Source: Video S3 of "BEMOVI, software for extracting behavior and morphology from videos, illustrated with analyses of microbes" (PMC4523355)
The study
The authors present software that finds moving individuals in microscope videos, measures their shape and links their positions into trajectories. They test it on laboratory cultures of freshwater ciliates (single-celled protists).

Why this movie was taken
It is an overlay of the original video and the software's output, used to check tracking by eye. Live culture in a counting chamber is filmed from above in dark field (stereomicroscope, 25× magnification), so ciliates look white on black; debris may also be present. Coloured circles (red or magenta) and numbers are added by the software: colour codes the species, the number is the trajectory label. Detection relies on differences between frames, so immobile objects are treated as background. Which two species are shown, and which colour is which, is not stated. Single panel, 125 frames; the paper's videos were taken at 25 frames per second. No scale bar or clock.

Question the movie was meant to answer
Which objects does the software mark as individuals of each species, and how do these and their labels behave over time?

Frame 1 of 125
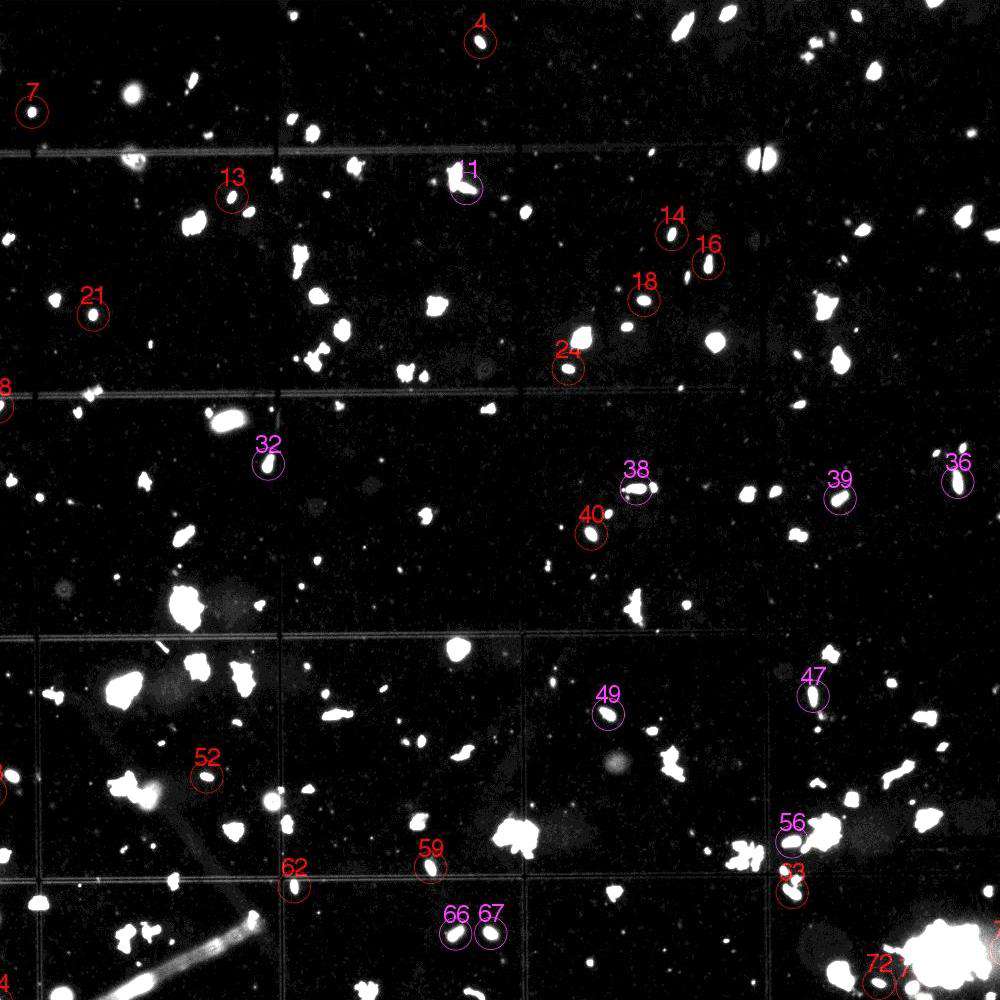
This is a mixed culture of two free-living ciliates, single cells that swim by beating rows of cilia. In ciliates generally, each beat has a power stroke and a recovery stroke, neighbouring cilia beat in waves, and the cell is driven along a helical path. Membrane potential and calcium entry control reversals and turns, which help a cell explore for food, typically bacteria, and back away from obstacles. Size, shape and swimming pattern follow from each species' body plan, so together they can identify a cell.

At the start, the cells labelled as one species (such as 4, 7, 18 and 52) are mostly small, compact ovals, while those labelled as the other (32, 36, 47, 49) tend to be larger and longer. The sizes come close to overlapping, as in 40 and 67, so shape alone may not separate every individual. Labelled cells are scattered and point in many directions, with no sign of a shared heading. Some, like 11 and 56, lie against irregular clumps, probably detritus or bacterial flocs, where they could be feeding or just passing.

Many bright bodies are unlabelled; some may be resting ciliates, since only moving cells are detected. A single frame cannot show swimming, so the coming frames must test which bodies propel themselves.

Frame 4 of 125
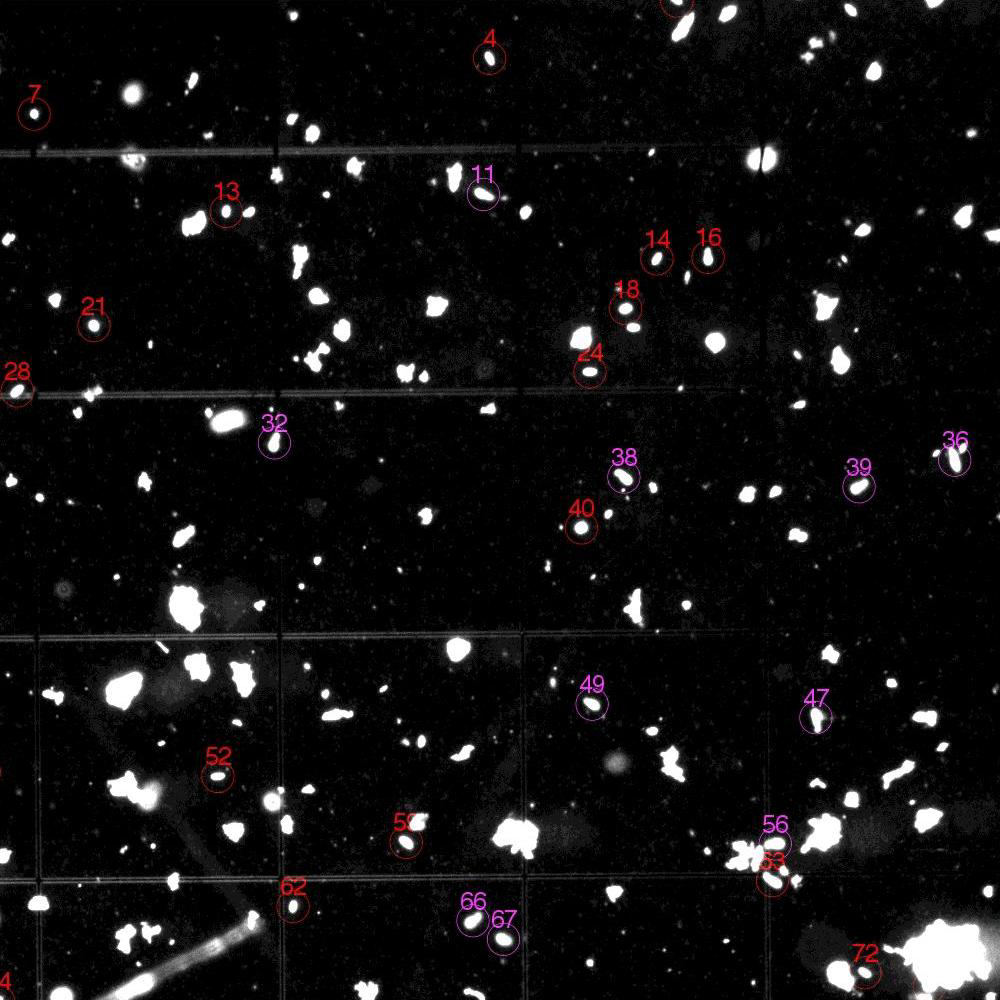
The labelled ciliates are now visibly swimming. Over about 0.12 s most move by roughly one body length, along their long axis, while the clumps around them stay put. Bulk flow cannot explain this: neighbours 66 and 67 diverge, and 24 and 18 move in opposite directions. Each cell is therefore probably driven by its own cilia.

Speed varies more among the smaller species, from 59, the fastest, to 16 and 7, which barely advance; the larger cells are more uniform. The ranges overlap, so speed alone would not identify a cell. Cell 38 swings its axis as it advances, a turn, and 40 shortens from an oval to a near-circle, probably tilting toward the viewer, as a helical path could produce.

Cell 11 pulls away from its clump and 56 leaves one for another, so both now look more like passers-by than settled feeders. Most unlabelled bodies stay still, though one beside 18 shifts slightly, so lacking a label does not prove immobility.

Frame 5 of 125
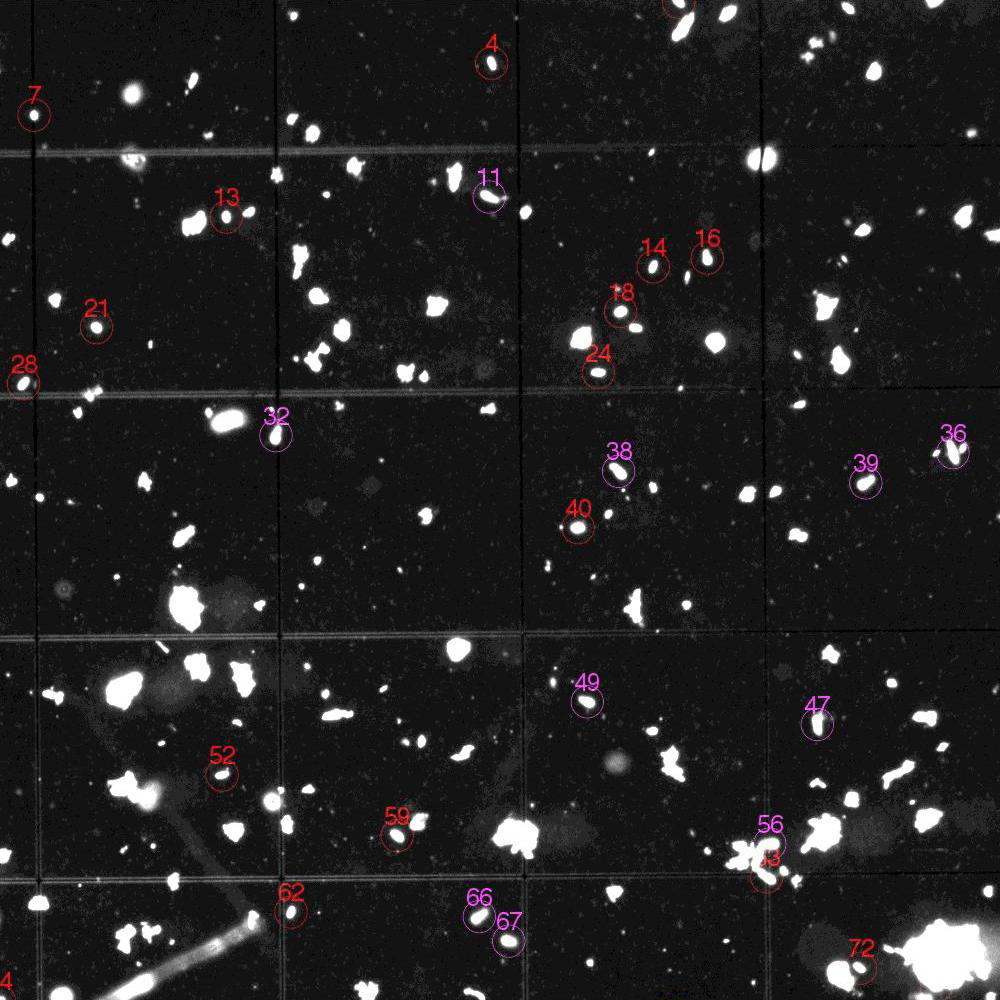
The ciliates keep swimming on the courses they already held: in 0.04 s the faster cells advance by roughly a third to a half of a body length. No labelled cell visibly reverses, so nothing suggests an avoiding reaction, which in other ciliates comes from calcium entry reversing the ciliary beat. Cell 59 is still the fastest and 7 and 16 still barely move, so these differences persist beyond one step.

Cell 40 looks oval again while moving along its long axis. That favours the brief tilt proposed earlier over a lasting shape change, though one frame cannot establish a helical period. Cell 36 slides between two stationary bodies without evident deflection, and 56 and 63 both press toward the same clump, where 56's outline now merges with it; contact or simple overlap would look alike from above. The unlabelled body beside 18 edges the opposite way from 18, so it is possibly a slow swimmer.

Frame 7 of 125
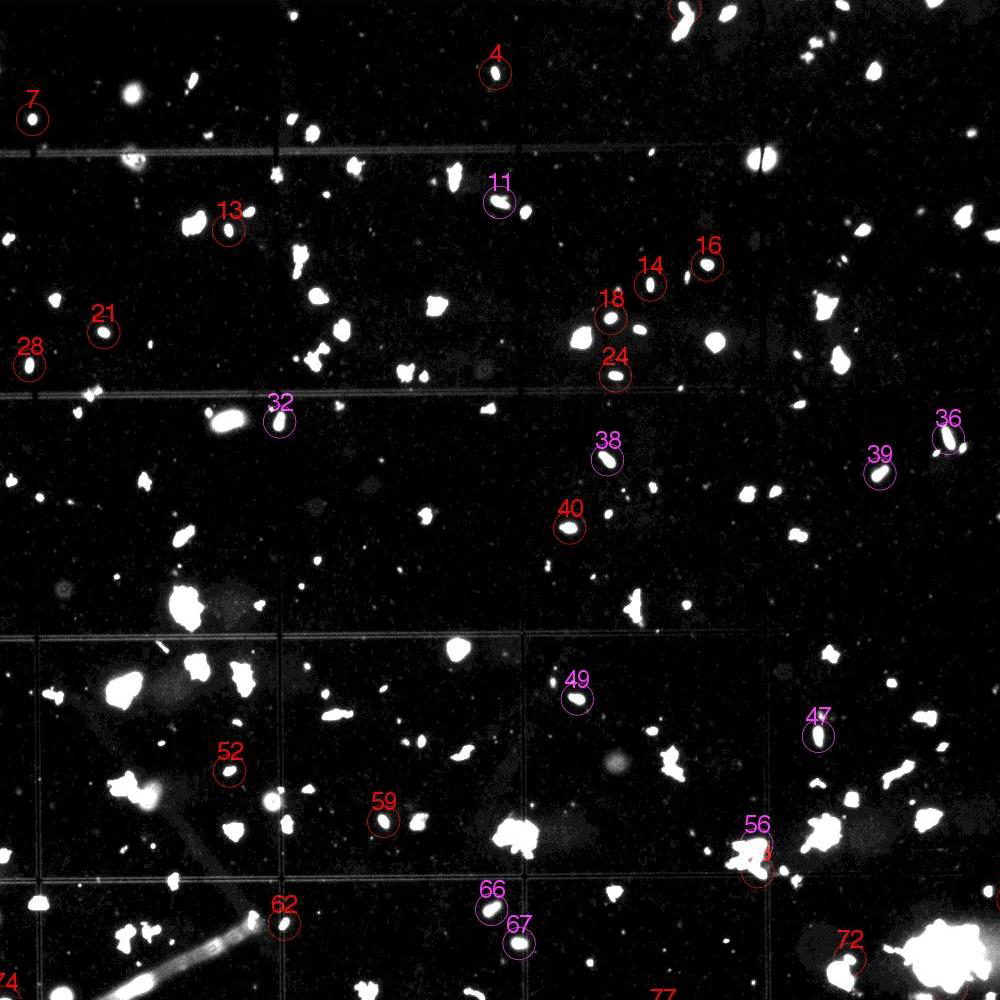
Several ciliates are now curving their paths while still swimming forward, so this looks like gradual steering rather than a backing-away response. Cells 28 and 59 swing their long axes toward a new heading as their tracks bend. This could come from uneven ciliary drive around the body, or be one arc of a helical path seen from above. Cell 16 differs: having crept one way and stopped, it shifts back by about a third of its length while its axis swings by more than 50 degrees. It is pivoting, and a brief backward slip cannot be excluded.

Cells 14, 24 and 28 now about match 59, which therefore no longer stands out as the fastest. Speeds remain broad within the smaller species: 28 covers roughly four times the distance of 7.

Cell 36 has nearly cleared the two bodies, which did not move, so it was not held there. Cells 56 and 63 merge further with the clump, while 72 slides against or over a rounded body; neither shows feeding. The unlabelled body beside 18 keeps creeping the same way, strengthening the case for a slow swimmer.

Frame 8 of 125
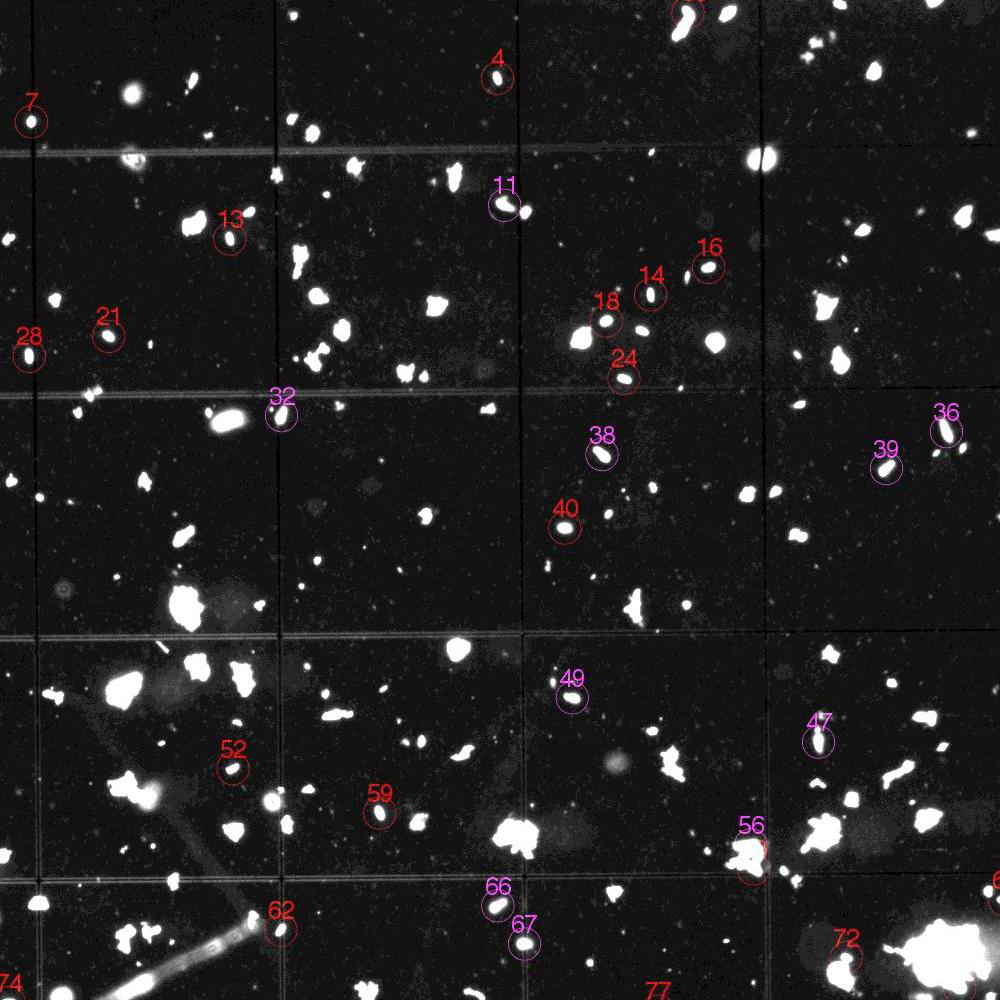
The ciliates keep swimming forward, and apart from a further small backward shift in 16, no labelled cell visibly backs up. Over 0.04 s, cells 14, 28 and 59 advance about half a body length or more, with 13 and 24 close behind, while 7 scarcely moves. The larger species still spans a narrower range of speeds, although 39 and 66 outpace 49.

Cell 16 stays almost in place but swings its axis by another 40 degrees or so and begins to lengthen. It is probably pivoting through a turnaround, so its cilia may be turning the body more than propelling it. Cell 40 keeps its oval outline as it moves along its long axis, so the tilt suggested earlier does not recur here.

Cell 36 is now clear of both small bodies, having passed them without stopping, and 11 closes on another. Cell 56's marker shifts along the clump, so it may be skirting or crossing it rather than attached; its outline is too merged to tell. The unlabelled body beside 18 creeps onward.

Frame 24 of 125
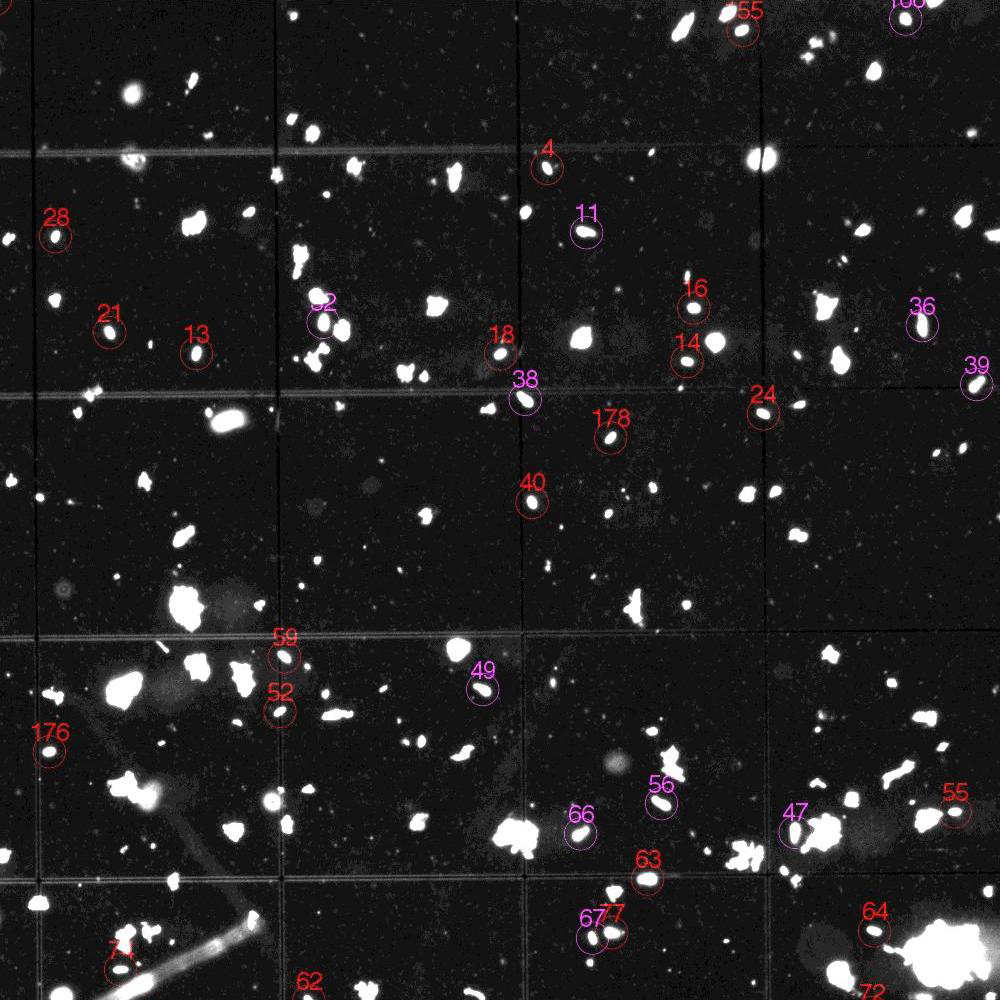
Cilia carry most cells several body lengths in this 0.64 s, but cell 21 doubles back: it advances, stalls, and ends almost where it began. During the stall its body swings smoothly through nearly half a turn while its centre shifts less than a body length. The same end therefore probably leads on both legs, which makes this a tight U-turn rather than backward swimming. Cell 16 turns around, advances, slows, appears nearly round, then lengthens along a new axis, so it probably tilts through a second turn.

The creeping body beside 18 is now convincingly a swimmer. Cell 14 meets it and they briefly merge; then one cell runs on fast along 14's old course as 178, while the other creeps on the body's old course as 14. The labels probably swapped. Broad 67 and slimmer 77 also meet, share an outline and continue on course, and there too the numbers exchange: 67 now sits on the slim cell.

Cell 18 crosses or skirts a clump, and 56 and 63 leave theirs on separate courses. All three look like passers-by, with no evidence of feeding. Cell 47 has just reached another clump.

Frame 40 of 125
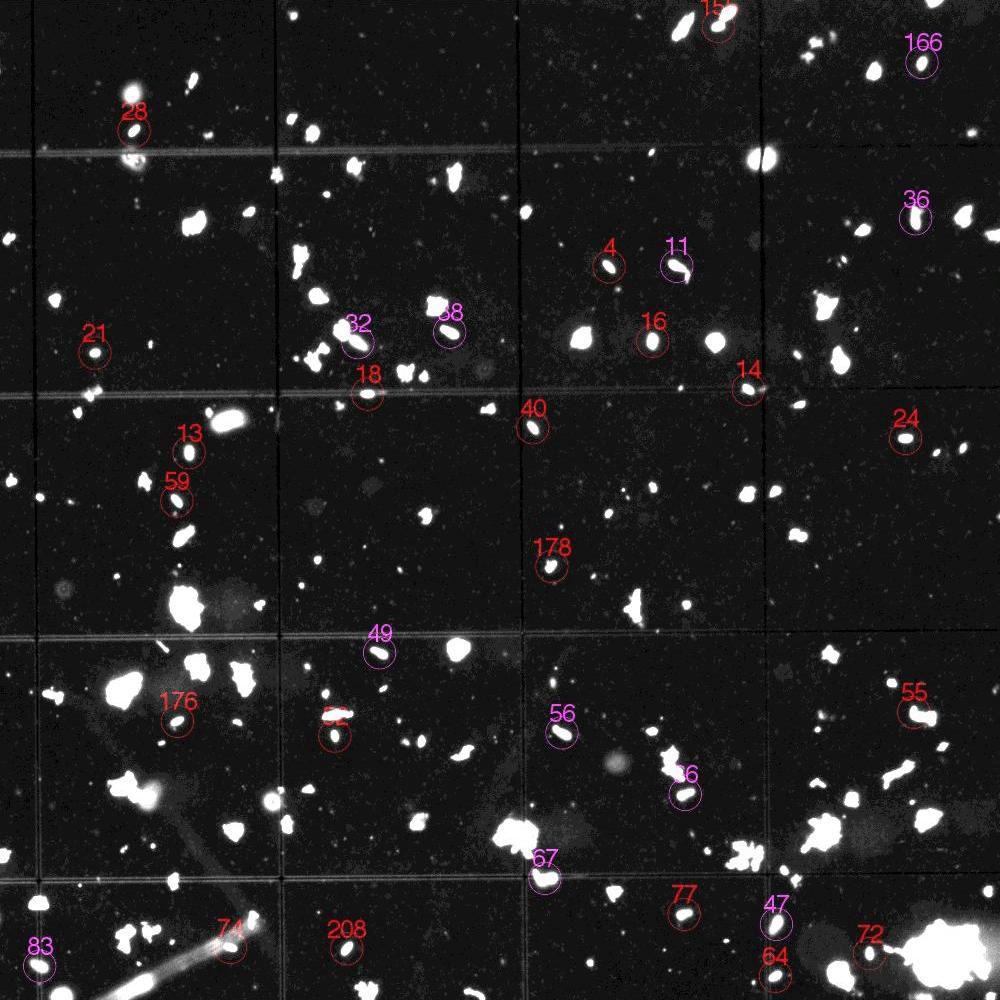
Ciliary swimming carries nearly every labelled cell past or across obstacles without stopping, so the clumps look like scenery rather than feeding sites. Cell 47 slides along its clump and leaves, 18 crosses another, and 74 runs along the fibre and slows near its end. Cell 32 overlaps a rounded body, briefly loses its label, then emerges beyond it. Cell 52 leaves its clump with a new body axis, so contact may have turned it.

Cells 13, 40 and 178 weave gently, their axes swinging to one side and back as they advance. This fits helical swimming seen from above better than isolated turns. Cell 21 turns back a second time, its axis again swinging steadily, then looks nearly round and hardly moves for about 0.3 s before drifting off on a new heading; tight turning with a tilt fits better than backing up.

Cells 56 and 66 pass about two body lengths apart and keep their courses. The slim cell now called 67 and the broad 63, about twice its outline area, converge into one outline labelled only 67; overlap or contact would look alike. Cell 178 remains faster than 14, supporting the label swap.

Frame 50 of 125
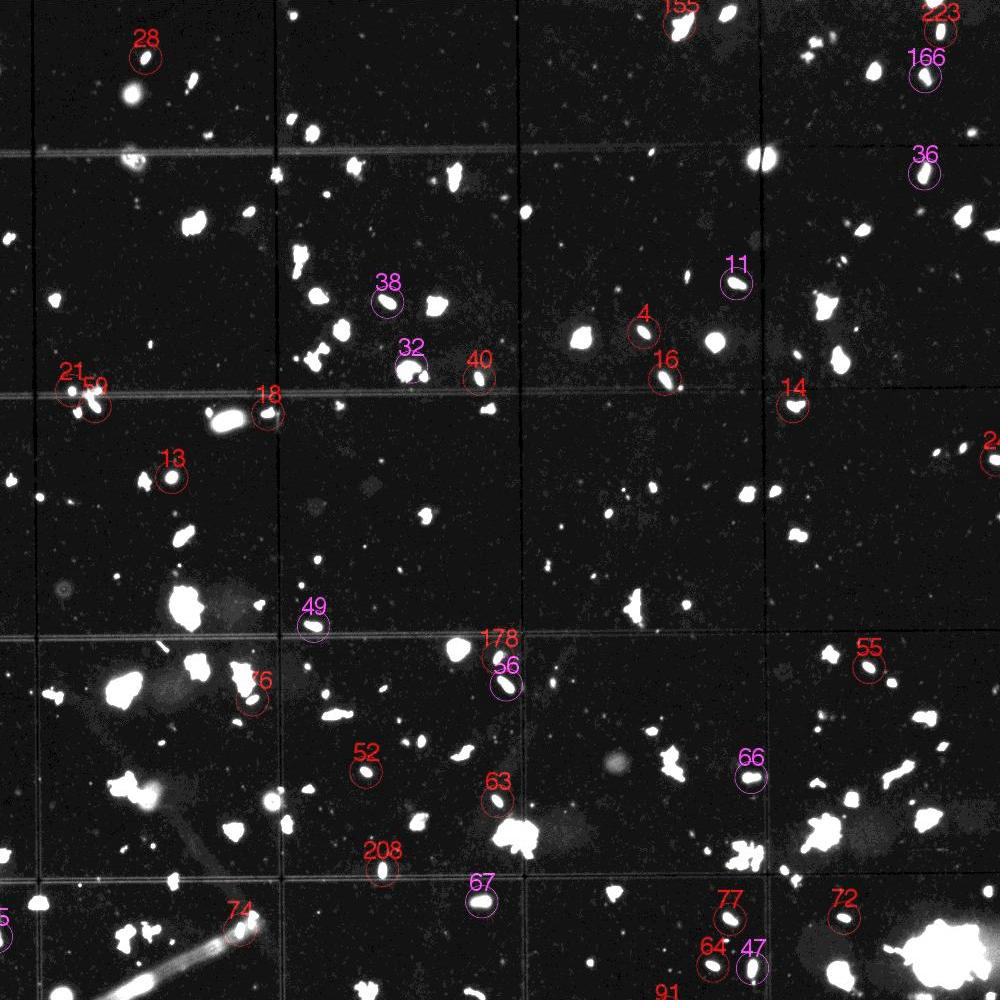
Encounters between ciliates still look like passing rather than feeding. The two cells merged at frame 40 separate and continue: the broad one swims on along its course while the slim one crosses the clump and emerges beyond it. Their numbers exchange, so the broad cell, until now 63 and marked as the smaller species, becomes 67 and is marked as the larger one. Neither engulfed the other, though brief contact remains possible. Cells 18, 38, 40 and 59 also pass beside or over stationary bodies without halting; 59 now overlaps a second clump, and 32 merges with another body.

Speed still separates the species poorly. Most larger cells cover similar distances, but 166 barely advances while its outline lengthens along a new axis, so it is probably turning or tilting. Among smaller cells, 59 travels about four times as far as 13. Cell 13 slows and becomes almost round, so it may be swimming partly in depth, which would hide some of its true speed.

Cell 74 advances little and has not cleared the fibre; it may be sliding along the surface.

